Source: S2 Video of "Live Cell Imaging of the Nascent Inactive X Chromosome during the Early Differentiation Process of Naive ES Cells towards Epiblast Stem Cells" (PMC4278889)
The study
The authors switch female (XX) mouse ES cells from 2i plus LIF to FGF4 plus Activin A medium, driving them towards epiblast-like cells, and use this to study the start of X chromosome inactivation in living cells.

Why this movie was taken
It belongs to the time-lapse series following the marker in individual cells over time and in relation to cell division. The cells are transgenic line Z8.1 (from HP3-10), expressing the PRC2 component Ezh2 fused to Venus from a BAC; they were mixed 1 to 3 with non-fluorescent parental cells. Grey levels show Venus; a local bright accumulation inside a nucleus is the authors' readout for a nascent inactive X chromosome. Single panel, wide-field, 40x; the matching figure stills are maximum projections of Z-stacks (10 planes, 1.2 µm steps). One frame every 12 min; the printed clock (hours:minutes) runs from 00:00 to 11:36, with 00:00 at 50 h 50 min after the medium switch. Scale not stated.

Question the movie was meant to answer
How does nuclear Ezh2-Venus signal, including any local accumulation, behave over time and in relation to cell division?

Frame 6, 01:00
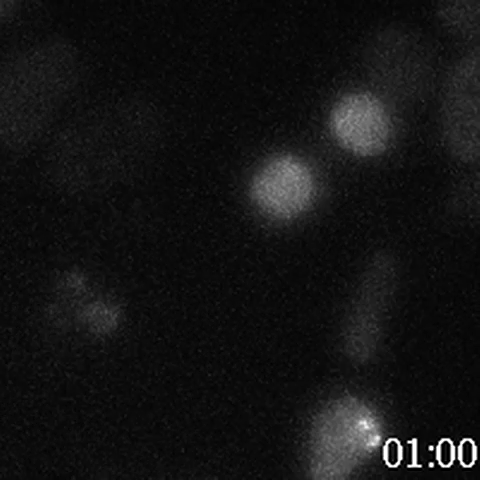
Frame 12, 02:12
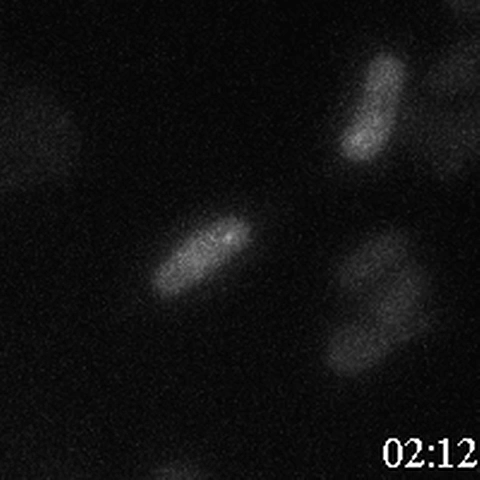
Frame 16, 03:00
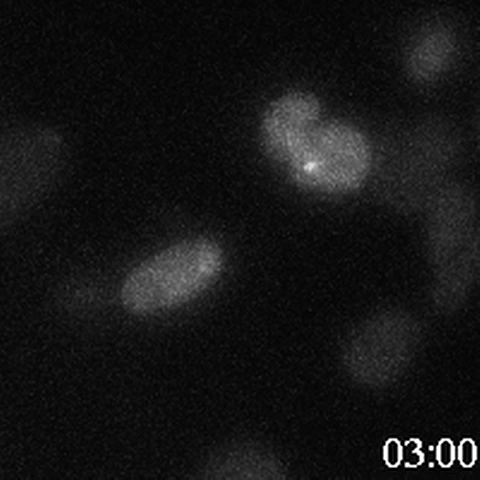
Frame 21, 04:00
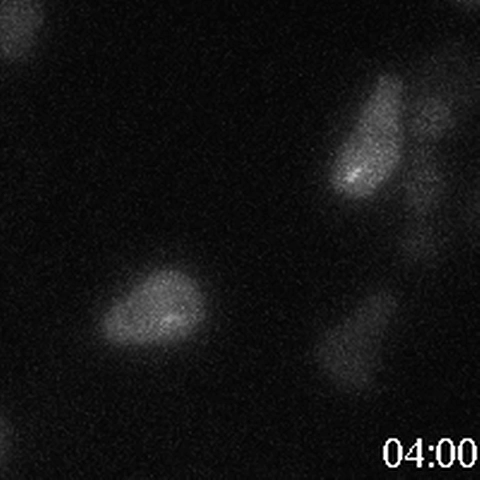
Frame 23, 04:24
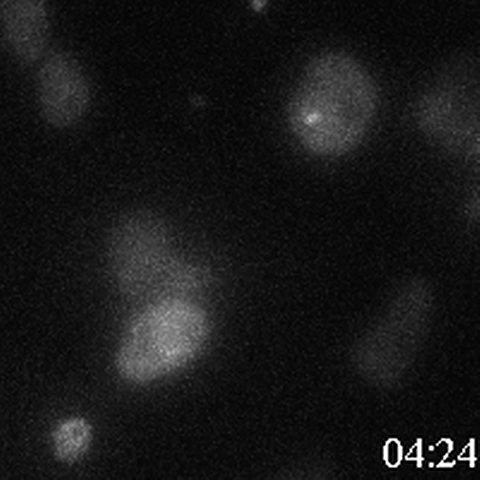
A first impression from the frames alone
Local Ezh2 enrichment returns much sooner after the second division than after the first. Seen: after the first separation (frame 5), nuclei refill with Ezh2-Venus by frame 6, but persistent foci appear only around frames 10-13. After the second separation (frame 45), both nuclei show a small edge focus by frame 46-47. Established: Xist-dependent and H3K27me3-dependent recruitment can both bring PRC2 to the inactive X. Inference: the chromosome may gain a mark or binding capacity during the intervening cell cycle, so that later recruitment is less limited, a form of maturation of the nascent inactive X. Better focus and the higher Venus level in the second pair are serious alternatives.

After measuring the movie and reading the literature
Ezh2 focus returns sooner after second division
In one followed family of cells, the bright Ezh2 spot that marks a newly silenced X chromosome was clear again 12 minutes after the second division but only about 50-60 minutes after the first, a difference the authors already report for this very movie and which the one other comparable family does not clearly repeat.

What speaks against a general claim comes first. The only other two-division family, S1, shows no clear shortening: about 8-11 frames against 7-8, by eye (0 of 1). No test of cause can be run: there is no Xist or H3K27me3 channel, and cell generation cannot be separated from eight hours of differentiation.

Ezh2, the enzyme of PRC2, gathers on an X chromosome being silenced and appears as a bright nuclear spot. The first reader saw the spot return sooner after the second division and suggested that the chromosome had matured.

In this pedigree the observation holds. Twelve minutes after separation, 0 of 2 first-generation daughters and 2 of 2 granddaughters have a clear spot (z>5). The granddaughters' spots are already 33% above the nuclear level. First-generation spots become lasting at +48 and +60 min, though weak peaks near the same place appear from +24 to +36 min, and one at +12 min cannot be ruled out. The shift is thus 36-48 min by the stricter rule and perhaps only 12-24 min by the looser one. Simpler scores that penalise the nuclear edge did not show the early difference.

Noise at +12 min is the same in both pairs, and Venus differs by under a fifth. Dimming the second pair and adding noise left the spots detectable in all 8 nucleus-frames. Brightness does not explain detection. Depth remains open, because second-generation spots lie nearer the nuclear outline. From one hour on, relative enrichment is no higher in the second generation; one granddaughter even dips at +96 to +108 min. What changed is onset, not amount.

The source paper states the result for this very cell: one hour without a focus after the first mitosis, only 12 minutes after the second (Fig. 3A legend). It adds that delays are frequently longer at early times, 'probably reflecting the dynamics of differentiation'. Its Fig. 2F fits this: nuclei with Ezh2 foci become more common between 40 and 64 h while Xist clouds do not. Fig. 4 shows other divisions but no two-division comparison. The average delay is 1.5 +/- 0.5 h.

Maturation is plausible by analogy: in mouse pre-B cells H3K27me3 stays on the mitotic inactive X while Xist-associated proteins leave. That work has no live Ezh2 timing in the passages read. The most economical account, an inference, is variable reloading in early G1 with a possible trend over differentiation. The finding is real in one pedigree and already published; only the per-frame measurement and the brightness control are added here.

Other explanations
1) Maturation by a retained mark (0.15). For: H3K27me3 stays high on the mitotic inactive X while Xist-associated proteins leave, in mouse pre-B cells (PMC12431858). Against: S1 does not clearly shorten (0 of 1); relative accumulation is not higher from +60 min. Untested: no Xist or H3K27me3 channel.
2) Higher Venus or better signal-to-noise: rejected as the cause of detection (noise equal at +12 min; 60/60 in 8 of 8 nucleus-frames). A kinetic effect of more Ezh2 is untested.
3) Depth or geometry (about 0.25 as a major contributor): second-generation foci are peripheral, first-generation ones more internal, so contrast could be diluted. The authors checked that nuclei were fully imaged in Z, which argues against missed planes but not against dilution.
4) Coarse sampling: each separation time is uncertain by up to one frame; this trims a 36-48 min gap but could account for much of a 12-24 min gap if the weak early peaks are accepted.
5) Wrong lineage link: unlikely; across the f27-f28 field shift the nucleus keeps its area (5437 to 5797 px) and focus.

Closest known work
PMC4278889 (source, opened): same cell, same movie, same direction, 1 h versus 12 min. Left as new: only a per-frame measurement, the brightness/noise control, and the note that relative enrichment is not higher after an hour.
PMC12431858 (passages opened): in mouse pre-B cells Xist-associated proteins leave the inactive X in mitosis, H3K27me3 is retained, and it cites Xist re-coating early in G1. Same theme of what crosses mitosis; no live Ezh2 timing or comparison of generations in the passages read.
PMC7926250 (passages opened): live H3K27me3 mintbody and Xist imaging in ES cells, accumulation timed from Xist onset; no return time after successive divisions in the passages read.
PMC5627167 (abstract listing only, not opened): review of Polycomb in X inactivation.

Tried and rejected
Eroded-mask and uncorrected peak scores did not show the early second-generation advantage: for example at +12 to +36 min a check gave z 3.2-3.3 (left) and 3.9-4.8 (right) against 2.1-3.8 in the first pair. They suppress or dilute foci near the edge, and the advantage emerges only with the radial-profile correction plus visible, position-stable spots (a check montage). Brightness as the cause of detection was tested and rejected. Automatic scoring of S4 was unreliable (field edge and clock; z up to 6.3 in nuclei with no visible focus), so S4 was read by eye. S5 and S6 were not timed; S1 was scored by eye in a crowded, small panel.

